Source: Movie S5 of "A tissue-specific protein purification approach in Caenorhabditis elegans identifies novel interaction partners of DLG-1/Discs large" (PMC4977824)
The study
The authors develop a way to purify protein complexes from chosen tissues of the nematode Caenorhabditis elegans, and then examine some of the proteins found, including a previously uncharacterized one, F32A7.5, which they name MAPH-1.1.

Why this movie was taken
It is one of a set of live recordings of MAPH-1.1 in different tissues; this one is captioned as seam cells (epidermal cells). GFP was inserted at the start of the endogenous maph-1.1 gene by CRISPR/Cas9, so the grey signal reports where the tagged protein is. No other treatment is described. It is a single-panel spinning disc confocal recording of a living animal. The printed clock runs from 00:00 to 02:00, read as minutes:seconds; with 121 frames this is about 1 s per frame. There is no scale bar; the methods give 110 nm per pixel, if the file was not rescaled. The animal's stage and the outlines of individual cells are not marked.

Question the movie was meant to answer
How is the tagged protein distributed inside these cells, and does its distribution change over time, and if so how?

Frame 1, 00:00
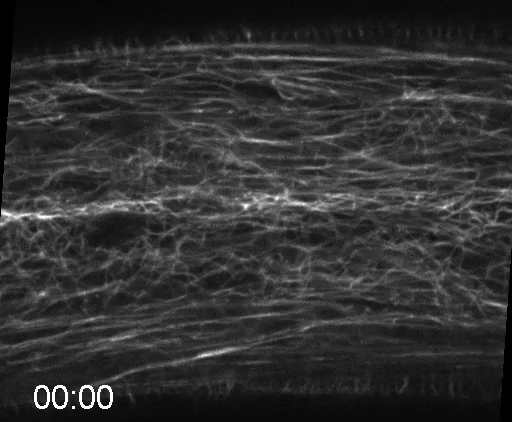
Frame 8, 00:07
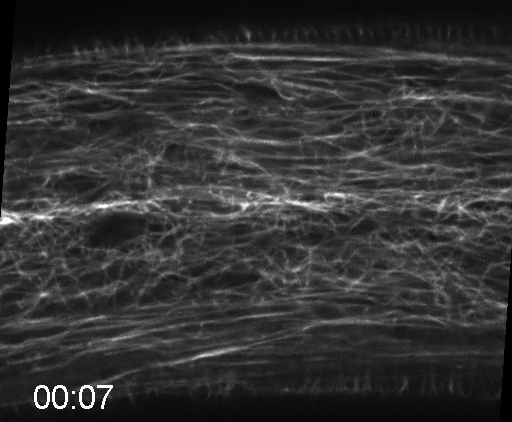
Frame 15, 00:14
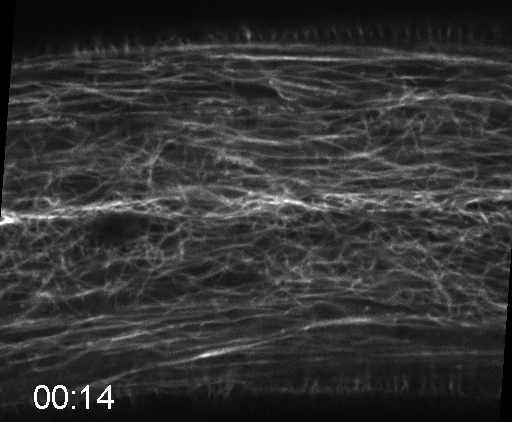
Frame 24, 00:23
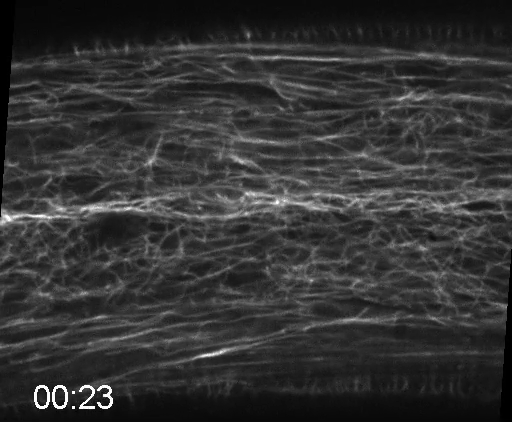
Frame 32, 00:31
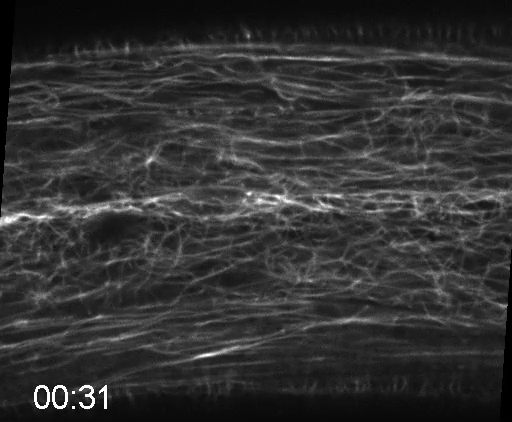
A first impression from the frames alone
One node in the dense band appears to host bright spots, a dot and transverse bars throughout the movie. A bright spot is at this place at 00:00-00:07, a compact dot at about 00:30-00:48, a short transverse bright bar at about 00:54, another bar at 01:25-01:36, and a spot again at 01:40. A spot or short bar travels with the flank after the slide. The notes call the 01:28 bar transient and of untraced origin, but the earlier bar at 00:54 seems to occupy the same position. A site where labelled segments repeatedly gather and turn across the band could be an anchoring or microtubule-organising site, a junction between seam cells, or the edge of a nucleus. Non-centrosomal organising sites are known in epithelia, but none is shown here.

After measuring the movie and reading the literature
Microtubules repeatedly bundle at one seam-cell spot
In the bright strip of seam cells along one worm's side, a 2-micrometre patch at one end of a lens-shaped outline keeps showing bright dots and short crosswise bundles for two minutes; microtubules bending round a nucleus, a border between two cells and an anchoring site all remain possible.

What cannot be tested comes first: no nucleus, cell border or growing microtubule end is marked in this movie, so the cause of the finding is open. What is seen comes from one site in one animal.

Seam cells run as a narrow strip along the worm's side, and their GFP::MAPH-1.1-coated microtubules form the bright central band. In mid-field the band splits round a lens of about 7-8 by 3 um. Its right-hand end holds a compact bright spot in 72 of 104 frames before the animal slides; the next place in the band has 30. The lead holds under five detection settings and in all four quarters of that period, narrowly in the last (17 against 13). The late spot moves with the tissue during the slide.

The description needs narrowing. This is an end face about 2 um tall, not a single node: the upper dot holds within half a pixel for 25 s and then goes, while other spots and the bars lie 1 to 1.5 um along the face. The place is more occupied, but not more often revisited, than others (3-8 separate visits against 9-11). Crosswise segments are commonest here within the band (59 of 121 frames against 41), yet a hypodermal place reaches 63. All five other movies have a persistent spot site.

Bending of bundles round one end of a nucleus fits the arc that joins the dot in frames 48-52, and the paper's still of seam cells as swellings round dark ovals. The lens is smaller than the seam-cell outlines in Fig. 4c. But when I asked whether ends of dark ovals are generally busy, only 3 of 10 poles were, and none of five ovals at both ends. The lens is also not as dark as a hypodermal hole. I put this reading at about 45%.

A border between two seam cells is a serious rival: DLG-1 in Fig. 4c marks those borders as short crosswise bars. Later work places NOCA-1 and gamma-tubulin complex puncta there, so an anchoring site is possible. Kymographs leaving the site show no clear outward growth, although the muscle control shows diagonals; in so dense a band this decides little.

The nearest paper, PMC7755398, calls the seam array a meshwork. What is left as new is a persistent, one-sided place in one cell. An organising centre is not shown.

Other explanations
1) Seam-seam cell border, about 20%. FOR: Fig. 4c shows DLG-1 as short crosswise bars across the strip, similar in shape to the bars here, and LGL-1 outlines narrowing where cells meet. AGAINST: no junction marker in this movie; those junctions lie far from the cell middle; seam cells fuse at mid-L4 (PMC4608005), and the stage here is unmarked.
2) Cortical or junctional anchoring or nucleating site, about 15%; may coincide with 1. FOR: NOCA-1 and GIP-1 puncta at seam-seam and seam-hyp7 junctions (PMC7755398). AGAINST: no single fixed focus; kymographs on four paths from the site show no clear outgoing diagonals though the muscle control shows diagonals; weak, as the seam is dense and MAPH-1.1 coats the lattice.
3) Chance or ordinary bundle crossings in a dense band, about 15%. FOR: separate visits are no more frequent than elsewhere; 5 of 5 other movies have persistent sites. AGAINST: 72 v 30 frames, leading in 4 of 4 quarters.
4) Centrosome, about 5%. FOR: seam cells divide in larval stages. AGAINST: no persistent aster; the spot changes place and is replaced by bars.
5) Hot pixel, splice or drift: rejected.

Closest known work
NEAREST: PMC7755398 (Castiglioni 2020, passages opened): same MAPH-1.1::GFP reporter; seam network less well defined but also a meshwork; NOCA-1 and GIP-1 puncta at seam-seam and seam-hyp7 junctions. Left as new: only a persistent, one-sided place of spots and bars at one lens end in one seam movie.
PMC4608005 (Wang 2015, passages opened): NOCA-1, gamma-tubulin and PTRN-1 build larval epidermal arrays; seam fusion at mid-L4; no seam node in passages read.
PMC5053806 (Chuang 2016, passages opened): lateral hyp7 meshwork, mostly anteroposterior; PTRN-1 puncta; a different cell.
PMC7043892 (Taffoni 2020, passages opened): EB1 comets in hyp7 and seam; wound response.
PMC6514414 (abstract only): nucleation from junctions and hemidesmosomes in embryonic epidermis.

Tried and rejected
Camera fault, splice and drift. Brightness alone. One continuous object. More frequent separate visits than elsewhere: came out against, 3-8 v 9-11. Uniqueness of crosswise segments in the animal: against, 63 v 59. Uniqueness of persistent sites across tissues: against, 5 of 5 other movies. Busy poles as a general feature of dark ovals: against, 3 of 10 poles, 0 of 5 ovals at both ends. Outgoing growth by kymograph: none clear, inconclusive. A second lens at x 410-470: no clear equivalent.

